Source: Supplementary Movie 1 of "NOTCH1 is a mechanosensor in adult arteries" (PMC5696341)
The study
The authors study how endothelial cells, which line arteries, respond to the shear stress of blood flow, and what the receptor NOTCH1 does in this. They use cultured human aortic endothelial cells (HAECs) and mice.

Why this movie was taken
It is the control (scrambled siRNA) for a comparison with NOTCH1 knockdown cells, shown in another movie. A confluent HAEC monolayer is loaded with the calcium indicator Oregon Green BAPTA-1 (brighter when calcium rises) and put under laminar flow (20 dynes per square cm, starting at time 0). Left: the cells, with fluorescence intensity in false colour from blue (low) to red (high), corrected for photobleaching. Right: two plots against time, raw fluorescence before bleaching correction (top) and calculated calcium concentration in nM (bottom); they appear to follow the red-boxed cell, but the available legend is cut off. Images were taken every 1 s; the printed clock runs from 28 to 600 s. The first 25 s were removed because of camera saturation. Scale bar 20 µm.

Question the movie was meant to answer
Does calcium inside individual control cells change over time under laminar flow, and if so, how?

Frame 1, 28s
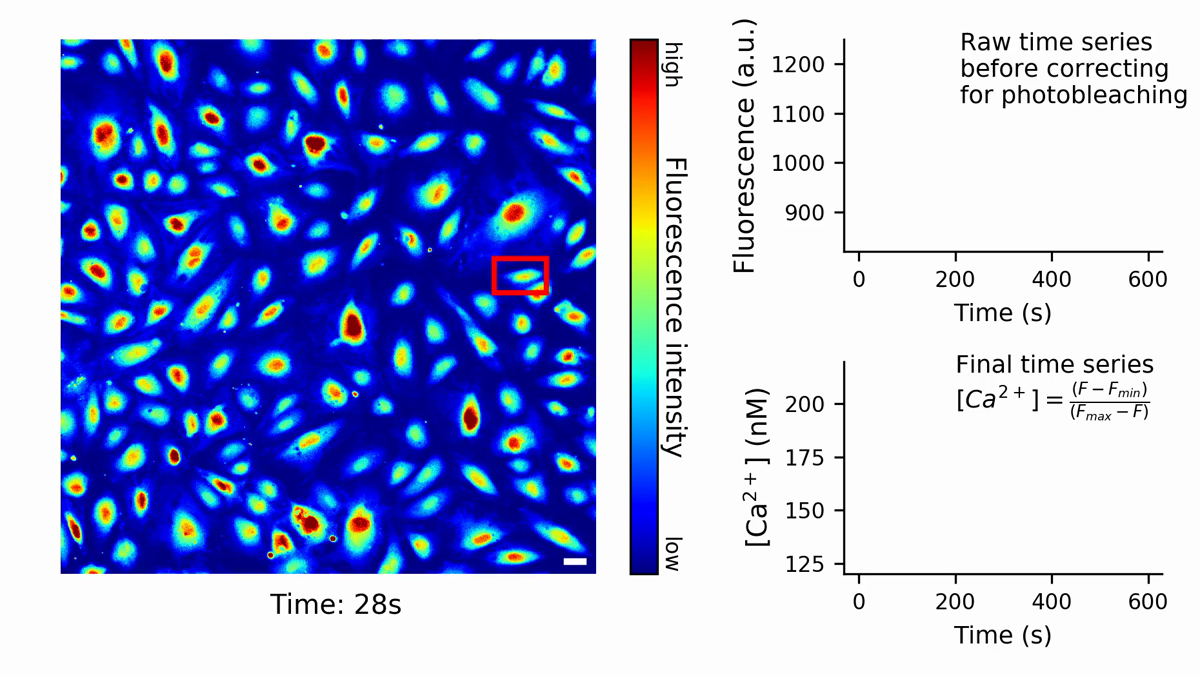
These human aortic endothelial cells form a confluent sheet like the one lining an artery, and they have been under arterial-level shear for 28 s. Endothelial cells normally hold cytosolic calcium near 100 nM by pumping it out and into the ER. In other work, shear acts on mechanosensitive channels such as Piezo1, on junctional complexes and on ATP release; calcium then enters through the membrane or leaves the ER through IP3 receptors, driving outputs such as nitric oxide production. The scrambled siRNA leaves NOTCH1 in place, so this sheet provides the baseline for judging its loss.

The cells' long axes still point in many directions, as expected so early, since alignment with flow typically takes many hours. Oregon Green BAPTA-1 signal peaks over each cell's centre, probably because the nuclear region is thickest; the dim areas between are probably thin, spread cytoplasm rather than gaps. A few cells are far brighter than their neighbours, but with a single-wavelength dye this could mean more loading or thickness as easily as more calcium. Only change within a cell is informative. The boxed cell is moderately bright and its traces are still empty, so any response in the first 25 s is unseen and the state before flow is unknown.

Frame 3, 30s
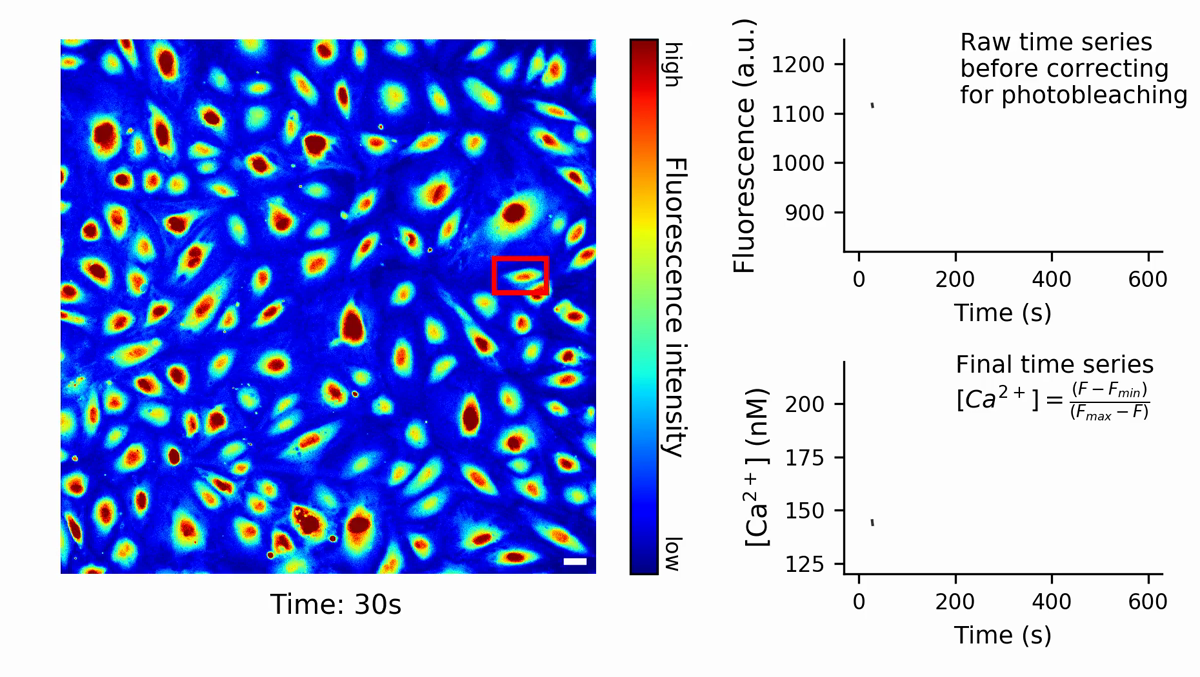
A few endothelial cells are already changing calcium on their own, although a step shared by the whole sheet comes first. Nearly every cell brightens together between 28 and 29 s, as do the dim areas between cell centres. Release through IP3 receptors or entry through membrane channels should differ between cells in timing and size, so this step is more likely a change in illumination, bleaching correction or display scaling.

Between 29 and 30 s the sheet as a whole is steady, yet two separate cells in its lower left part brighten sharply while three cells near the lower edge dim. Such opposite changes within one second cannot come from the display. They fit calcium release or entry starting in some cells while pumps already clear it in others, so a response was probably under way before the record begins.

The boxed cell takes no visible part: its traces begin at about 1,115 units raw and roughly 145 nM. That is modestly above a typical resting value, but it depends on the dye calibration, and without a pre-flow reading it cannot be called either rest or the tail of an earlier shear response.

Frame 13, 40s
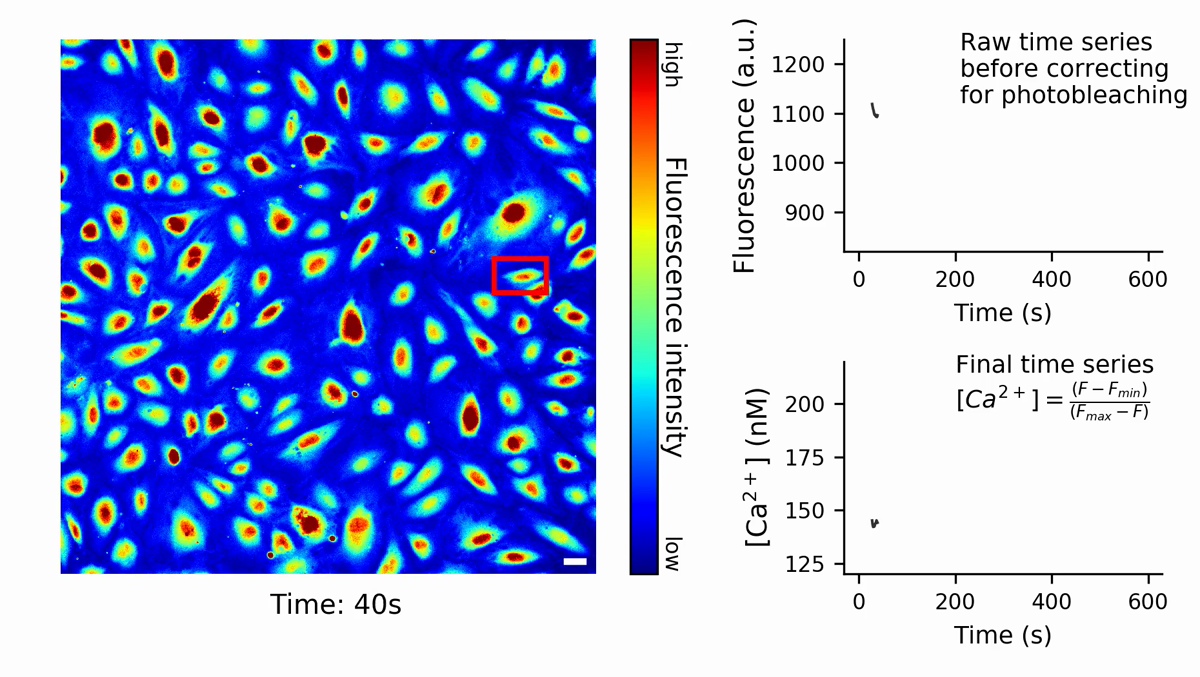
Many endothelial cells are changing calcium independently, and most of them are recovering. About a dozen of roughly 150 cells, mostly in the lower third of the sheet, start this stretch well above the level they hold at 40 s and dim at different times, some within 3 s, others by 36 to 38 s. Their spread of timing fits separate transients being cleared by SERCA and plasma-membrane pumps, perhaps the end of a response to flow onset; in cultured endothelium from another vein, flow onset raises mitochondrial calcium in every cell within 1 s, followed by a slow decline (PMC9729216).

Other cells are only now firing. Two in the lower left part peak at about 31 to 32 s and fall, a small cell above and left of centre jumps at 35 to 37 s, and an elongated cell left of centre flares from 38 to 40 s, from its middle out into its cytoplasm, while its immediate neighbours stay steady. Rises this fast fit IP3-receptor release amplified by calcium itself, though channel entry could contribute. One of the cells peaking at 31 s touches a cell that was bright first and fading, so a signal may have passed between them, but one pair could be coincidence.

The boxed cell stays quiet near 145 nM. Its raw signal slips from about 1,115 to 1,095 as the whole sheet dims slightly, so the decline is not a response of this cell. Equal flow is not producing a synchronous response here.

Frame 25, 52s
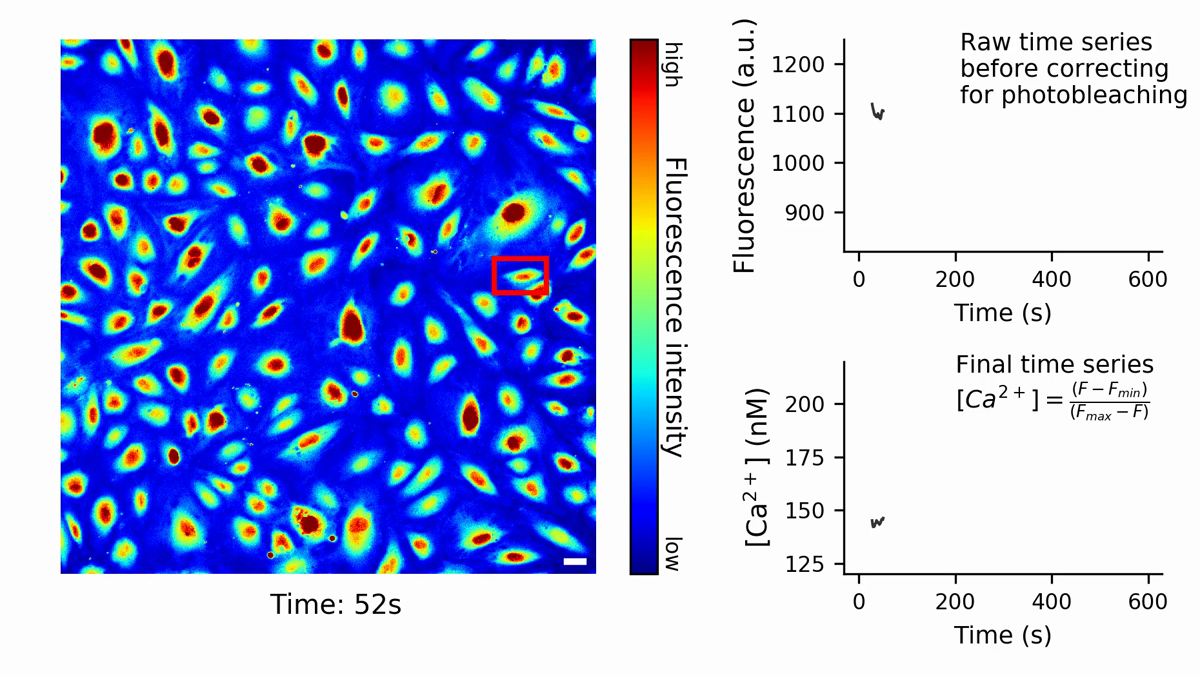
The flaring cell left of the sheet's centre now completes its spike, bringing calcium down within seconds of the peak at about 41 s. Its cytoplasm is still bright at 42 s, shrinks back toward the cell's centre by about 44 to 46 s, and by 52 s only a moderately bright core remains. A rise within about 3 s followed by a slower fall fits brief release or entry that shuts off, after which SERCA and plasma-membrane pumps clear the calcium. The reversal also rules out lasting dye accumulation or cell thickening as the cause.

Two distant cells run their own courses over the same seconds. The small cell above and left of centre, raised since 37 s, returns to its starting level by about 50 s; an elongated cell above the centre peaks at about 41 to 42 s after a gradual climb of roughly 9 s and is back by about 53 s. Fast and slow rises side by side suggest that cells differ in how readily their release becomes regenerative. None of the adjoining cells flares strongly in turn; a small cell touching the flaring one brightens weakly with it, which may only be overlap with the bright cytoplasm.

The boxed cell only wavers around 144 to 147 nM, too little to call a response. Several unconnected cells have thus spiked within 15 s of one another, but whether shear triggers them cannot be judged without a pre-flow record.

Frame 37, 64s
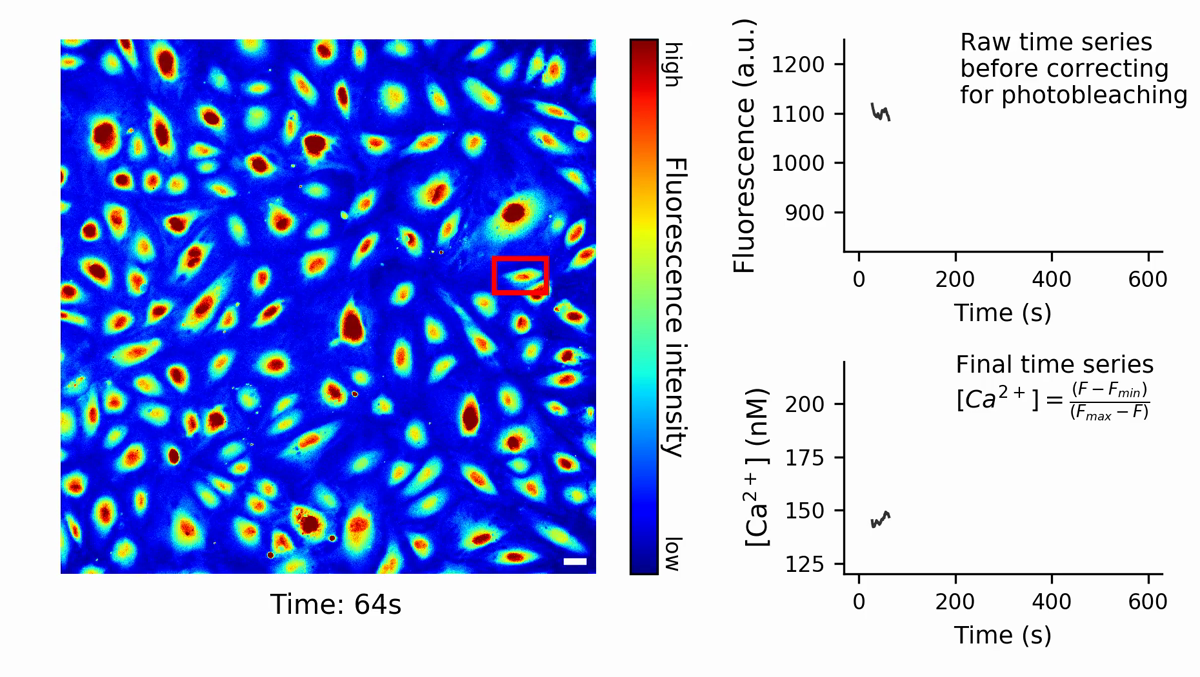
The endothelial sheet is in a quiet stretch: over these 12 s no cell produces a flare like the earlier one, and the cell that spiked stays near its recovered level. Its pumps are therefore holding calcium down after the spike, with no second release so far. This silence could reflect IP3 receptors recovering from calcium inhibition, ER refilling, or simply too little IP3 to trigger another release; the movie cannot separate these.

The boxed cell's calculated calcium creeps from about 146 to 149 nM and then slips to about 147. Its raw signal also rises slightly before falling to about 1,085, so a tiny real fluctuation is possible. However, raw fluorescence is now below its starting value while calculated calcium is slightly above, so the net gain depends on the bleaching correction. Continued shear alone is not keeping these cells visibly spiking at this stage.

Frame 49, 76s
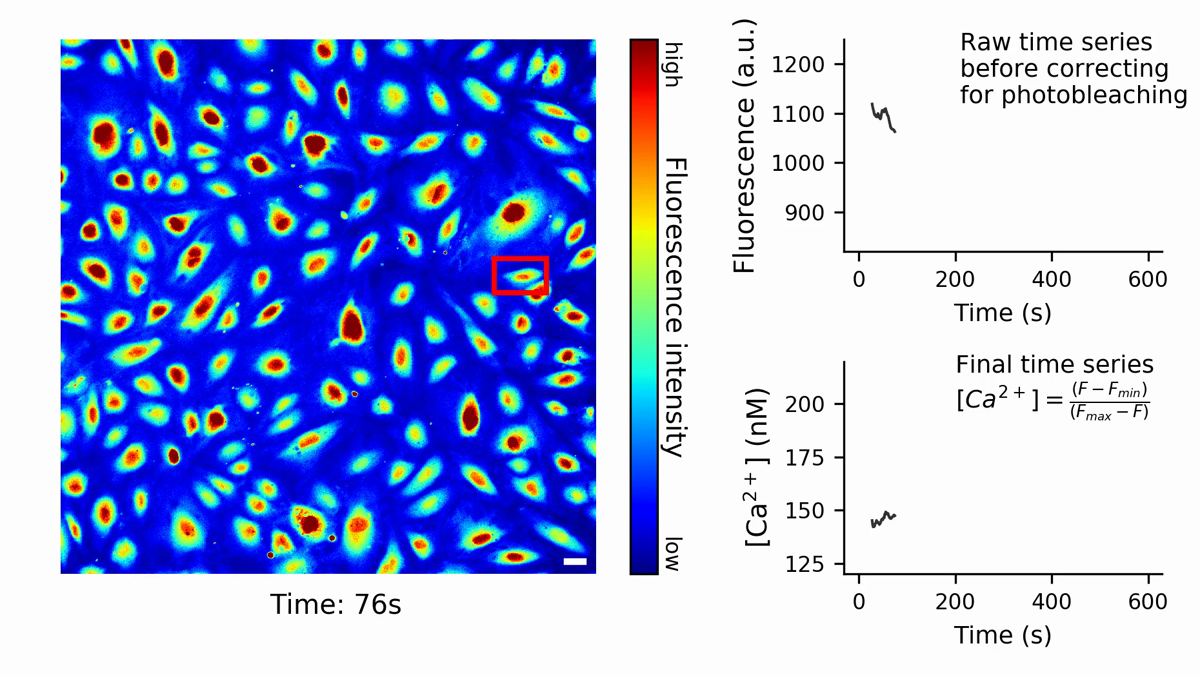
The endothelial cells remain quiet: no cell flares or fades beyond small frame-to-frame flicker, and the cell that spiked earlier does not fire again. Across the sheet, calcium entry and leak therefore seem to be balanced by pumping into the ER and out of the cell, although shear continues unchanged. The spiking cell has now gone more than 20 s since recovery without a second release, so if it is an oscillator its interval is longer than that; a single isolated spike is equally possible.

The boxed cell supports this balance, with calculated calcium staying near 147 to 148 nM while its raw signal falls from about 1,085 to 1,065. The whole sheet dims slightly over the same seconds, so most of that raw fall is probably a shared brightness shift plus bleaching, although a slow calcium drift common to all cells could be hidden in it. Steady shear at this stage is compatible with stable calcium in most cells, but the quiet stretch is too short to show lasting adaptation to flow.

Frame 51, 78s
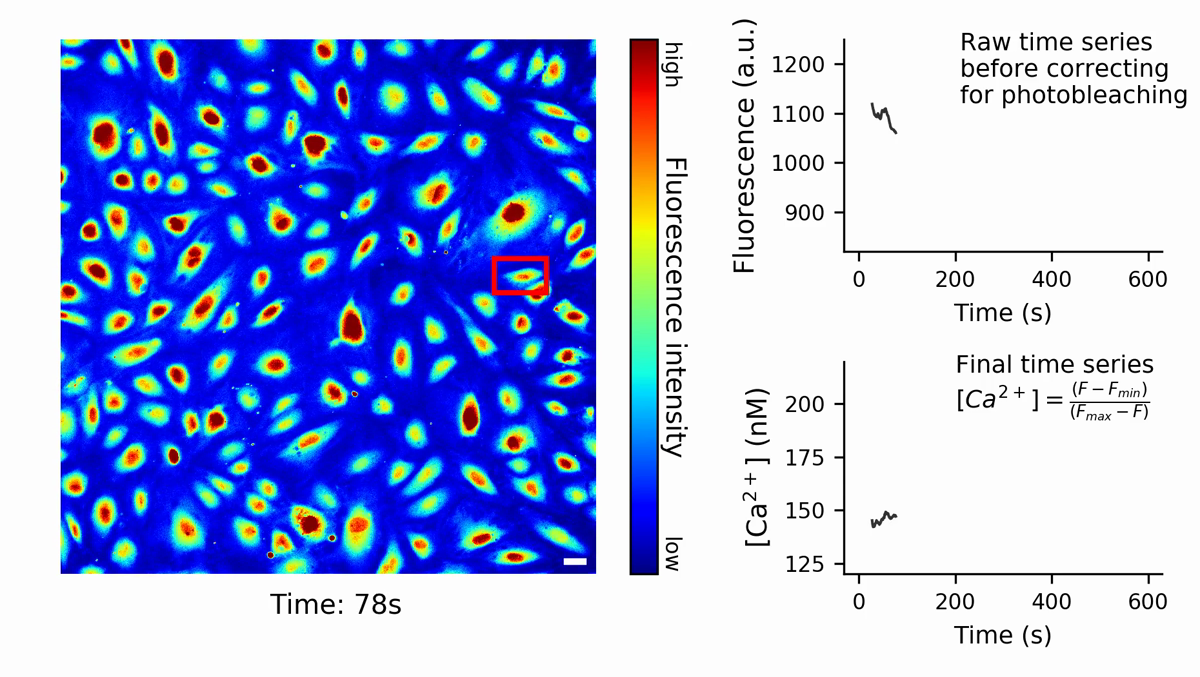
The endothelial cells show no calcium event over these two seconds: no cell flares or fades apart from its neighbours, the cell that spiked earlier stays at its recovered level, and the sheet as a whole keeps the same brightness to within a fraction of a percent.

The boxed cell agrees, with calculated calcium still near 147 nM and raw signal only marginally lower, around 1,060. Calcium entry and removal therefore still appear balanced under flow, although two seconds adds little evidence about how long that balance lasts.

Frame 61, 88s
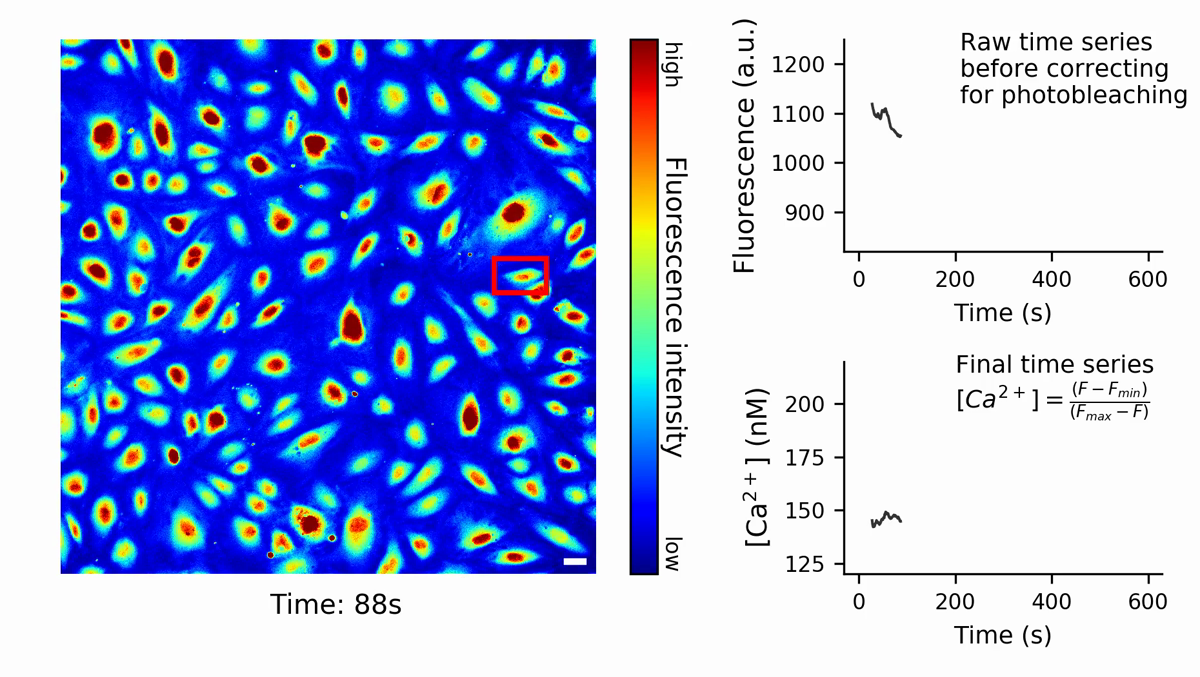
One endothelial cell fires a calcium spike while the rest of the sheet stays steady under unchanged shear. It lies near the sheet's right edge, above the boxed cell. Its calcium signal starts up at 83 to 84 s, spreads bright from the cell's centre into its cytoplasm, peaks at about 86 s and is beginning to fall at 88 s. A rise completed in about 3 s again fits regenerative release, probably through IP3 receptors, with brief channel entry as an alternative. This cell also dimmed over the first ten seconds of the record, so this may be its second release. Its neighbours do not follow, so no visible wave leaves it.

The cell left of centre that spiked at about 40 s has now gone more than 35 s since recovery without firing again, so rapid repetitive spiking is unlikely for it, though a slower oscillation remains possible.

The boxed cell's calculated calcium eases from about 147 to 145 nM, within the range it has wandered through since 30 s, while its raw signal slips only from about 1,060 to 1,054. A small error in correction explains that as well as pumps slightly outpacing entry. The cell is back near its first recorded value, so the small rise to about 149 nM was not sustained.

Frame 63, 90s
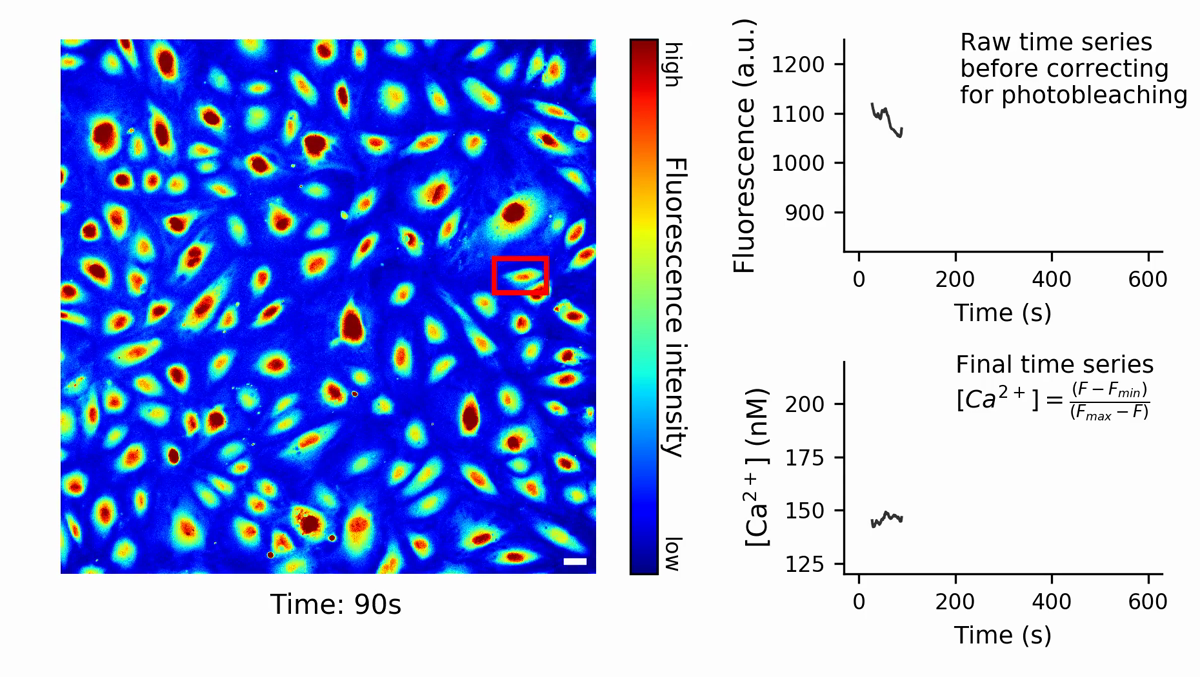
The cell near the sheet's right edge is now clearing calcium after its peak at about 86 s: its signal falls over these two seconds while its neighbours' does not, as expected once release shuts off and pumps take over. No new cell starts a spike.

The rest of the sheet brightens slightly, cells and thin cytoplasm together, as part of a smooth rise under way since about 86 s. Separate IP3-receptor releases, or a wave passed through gap junctions, would be expected to differ in timing from cell to cell, so a change in illumination or detection is more likely.

The boxed cell's raw signal rises with the sheet, from about 1,054 to 1,063, and its calculated calcium from about 145 to 146 nM. Because the uncorrected signal rises too, display scaling or bleaching correction alone cannot explain it. A tiny synchronous calcium rise remains possible, but the value stays within the cell's earlier range, so changes of 1 to 2 nM in this trace should not be read as shear responses.

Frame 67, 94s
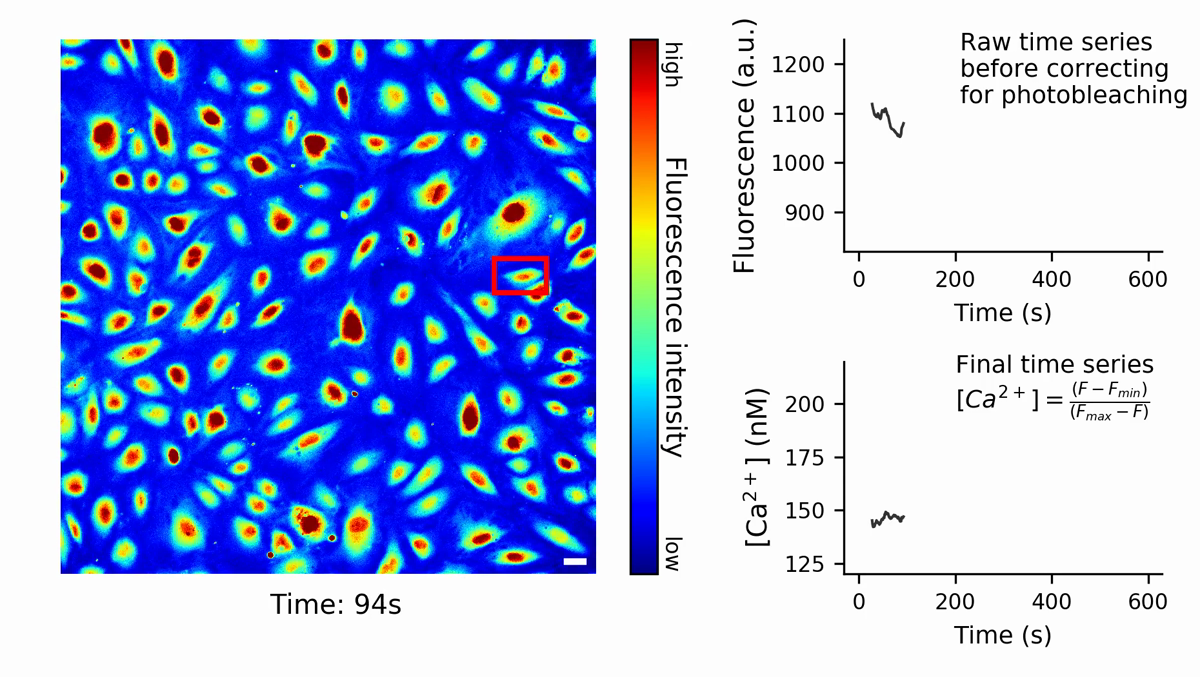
The cell near the sheet's right edge continues its recovery, losing about half of its remaining calcium signal over these four seconds, while no other cell flares or fades relative to its neighbours. Its fall is slower than its rise, as expected when pumps must remove what release delivered in a few seconds. Elsewhere, with shear unchanged, entry and leak still appear matched by pumping, and any IP3-driven release stays too small or too local to register as a whole-cell spike.

The boxed cell's raw signal climbs a little further, from about 1,065 to 1,077, yet its calculated calcium stays near 147 nM. Bleaching alone cannot make raw signal rise, and a correction based only on smooth dye decay would turn that rise into higher calcium. The correction therefore probably also removes a brightness change shared across the sheet, which is brightening at the same time; this favours an illumination or detection shift. If so, the final trace could also hide a small calcium rise shared by all the cells, so it is best suited to showing changes particular to this cell.

